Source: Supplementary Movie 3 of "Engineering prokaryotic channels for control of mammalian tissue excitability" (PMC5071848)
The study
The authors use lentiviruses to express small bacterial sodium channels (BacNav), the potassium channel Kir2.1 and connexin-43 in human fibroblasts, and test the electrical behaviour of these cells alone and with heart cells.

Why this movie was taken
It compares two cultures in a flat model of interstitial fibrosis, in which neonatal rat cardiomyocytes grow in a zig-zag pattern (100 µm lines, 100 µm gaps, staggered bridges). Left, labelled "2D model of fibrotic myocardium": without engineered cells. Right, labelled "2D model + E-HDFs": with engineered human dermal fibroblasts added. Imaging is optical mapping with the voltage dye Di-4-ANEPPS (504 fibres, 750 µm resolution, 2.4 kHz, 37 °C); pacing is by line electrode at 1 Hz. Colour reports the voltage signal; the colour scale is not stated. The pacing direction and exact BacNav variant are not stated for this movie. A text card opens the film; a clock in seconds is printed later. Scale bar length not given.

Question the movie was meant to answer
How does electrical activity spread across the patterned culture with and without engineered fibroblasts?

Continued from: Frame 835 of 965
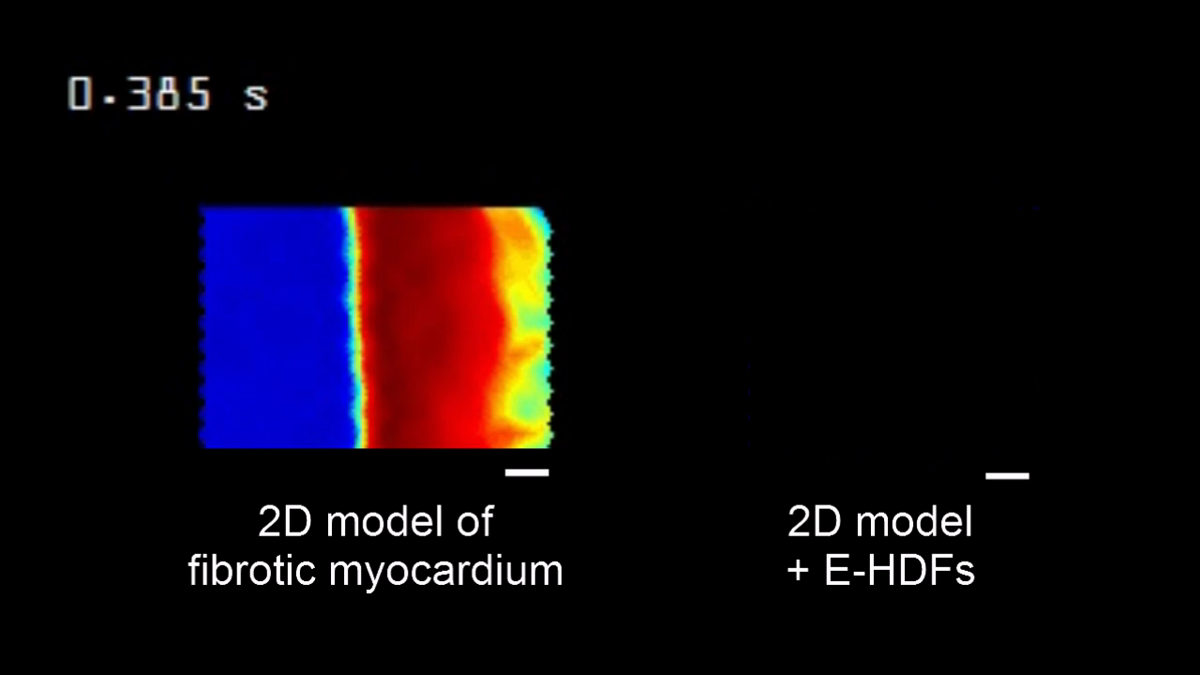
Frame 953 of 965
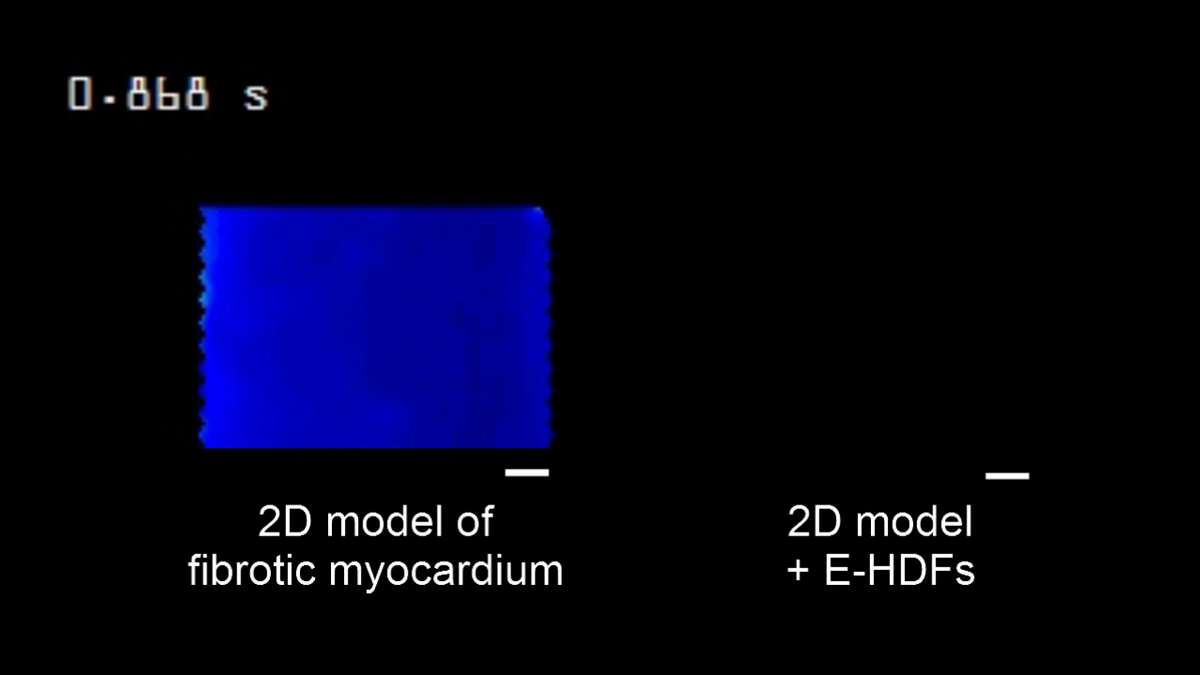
The untreated cardiomyocytes again finish a slow but unblocked beat across their strands, and recovery travels behind excitation at almost the same speed. From 0.467 to 0.541 s front and tail each advance about 16–17% of the sheet, so the excited band stays about half a sheet wide. Each group of cells therefore probably keeps its plateau for a similar time before calcium current wanes and potassium current prevails.

Local action potentials again last about 0.23 s at half height, against about 0.13 s in untreated cells paced along the strands. Slow transverse spread may lengthen the action potential, or the cultures may differ. The far-edge cells, with no neighbours downstream to sustain them, last as long as the rest, so electrotonic support from later-firing cells is probably not the main cause.

At 0.786 s one far corner is still near plateau, on the margin that led activation for most of the crossing. Local variation in duration probably causes this, not activation order alone. By 0.868 s only a faint edge residue remains, with no re-entry. As a probable replay, this adds no independent beat.

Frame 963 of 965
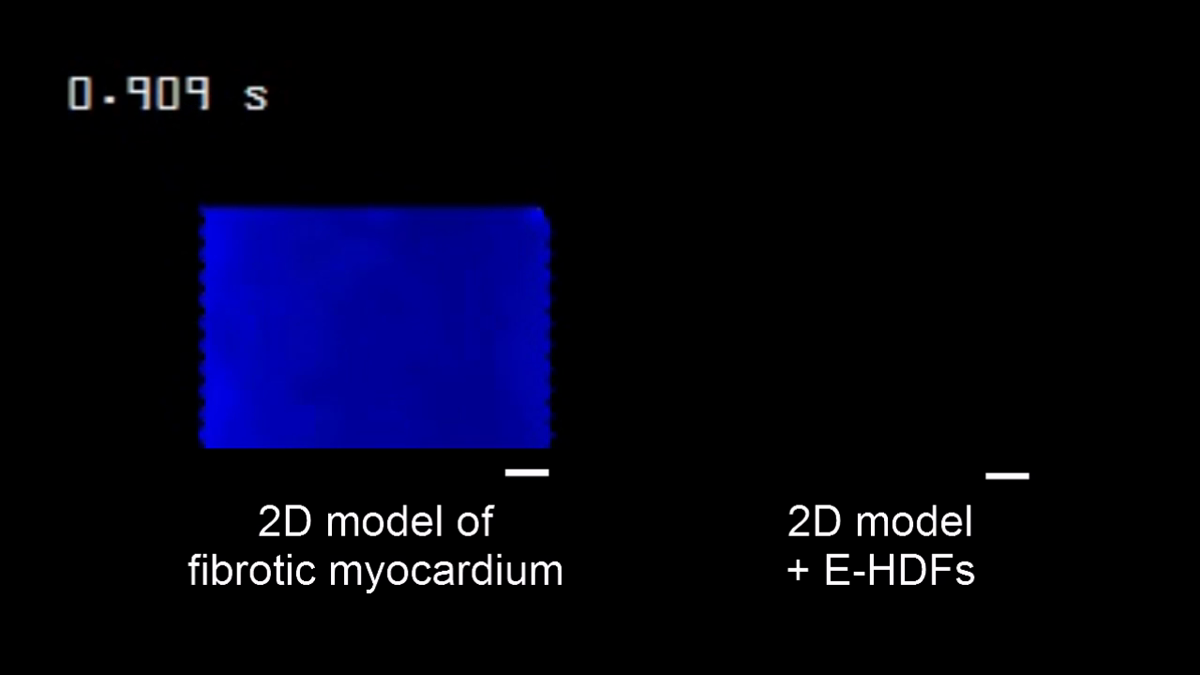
The untreated cardiomyocytes complete their return to rest, ending with the last-activated cells at the far edge. The patchy residue there at 0.868 s has mostly gone by 0.885 s, and little changes up to 0.909 s. Outward potassium current has probably brought these cells close to their resting potential. The faint rise that remains also appears slightly at the pacing edge, whose cells recovered long before, so it may be an optical offset. No new front arises.

Overall, E-HDFs leave conduction along the strands much the same but speed spread across them roughly four-fold, which supports rescue of the impaired direction. Each direction shows one beat played twice, in one culture per condition, so repeatability is untested. Separating BacNav firing from passive connexin-43 coupling would need coupled fibroblasts lacking BacNav.

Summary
Cardiomyocytes conduct by regenerative sodium current that charges the next cells through gap junctions. The zig-zag pattern leaves conduction along strands direct but forces transverse conduction through staggered bridges. E-HDFs occupy the gaps and can couple neighbouring strands.

Paced along the strands, both cultures captured at about 0.09–0.10 s, with E-HDFs about 6 ms ahead. They conducted at similar speed, were fully depolarised by 0.143 s and were near rest by 0.307 s. Paced across the strands, the E-HDF wave crossed its sheet in about 0.08 s, from roughly 0.105 to 0.19 s. The untreated wave needed about 0.43 s, from roughly 0.15 to 0.58 s, for its slightly longer sheet. At about 0.31 s it broke ahead at one margin, and the newly reached strands filled in within about 25 ms. Untreated recovery followed as a band about half a sheet wide, and the far edge was near rest by about 0.87–0.91 s. Neither culture showed block, re-entry or ectopic firing. Each test was one beat shown twice.

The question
The movie answers clearly how activity spreads in these two cultures, but only partly whether and how E-HDFs rescue conduction. Along the strands, spread is fast and similar in both (frames 249–253, 333–339), perhaps 5–9% slower with E-HDFs. Across them, the untreated wave is slow but unbroken, and the E-HDF wave is roughly four times faster (frames 609–611, 729, 833, 953). Part of the E-HDF lead is earlier capture, but the speed difference remains when each wave is timed by its own progress. One culture per condition, replays and no fibrosis-free control leave repeatability and completeness of rescue open. Pooled 750 µm signals cannot separate BacNav firing from passive connexin-43 relay. Active firing is favoured: the E-HDF wave takes about 2 ms or less per strand and gap, while passive myofibroblast inserts delayed impulses by about 30 ms [PMC4502285], and in the same study's other films E-HDFs alone conduct action potentials.

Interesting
1. Action potential duration does not tell one simple story. At half height it is about 0.13 s in both cultures along the strands, although E-HDF cells start down earlier and decline more gradually. Across the strands it is about 0.10 s with E-HDFs but 0.23 s without. Kir2.1 current may shorten the E-HDF side, yet the untreated transverse beat is itself unusually long, through slow spread or culture variation. In the study's other films, E-HDFs alone stay depolarised about 0.12–0.16 s with NavSheP D60N but 0.6–0.7 s with NavRosD G217A, so the variant used here could matter greatly. Confidence in the durations is high, in the cause low. Pacing the same dish in both directions, with myocyte-only voltage reporters, would test this.

2. The untreated transverse wave is short, occupying about half a sheet. This could make re-entry easier, whereas the E-HDF wave would be longer than its sheet despite its shorter action potential. I am confident of the short wave, but vulnerability is a guess. Premature stimuli or rapid pacing in larger cultures would test it.

3. E-HDFs seem to reduce direction dependence without abolishing it. All panels show the same fibre pitch and so share one scale; untreated conduction is about eleven to twelve times faster along than across strands, against about two and a half times with E-HDFs. The remainder could reflect slower fibroblast conduction or incomplete filling. Confidence in the reduction is moderate, because each direction may come from a different culture. Activation maps resolving single gaps, with varied E-HDF density and BacNav-free controls, would test this.

4. The untreated breakthrough shows how strands level the front: one local shortcut excites new strands, and conduction along them closes the lag. A pattern defect or an extra myocyte bridge is my guess for the shortcut. High-magnification imaging of that margin would show it.

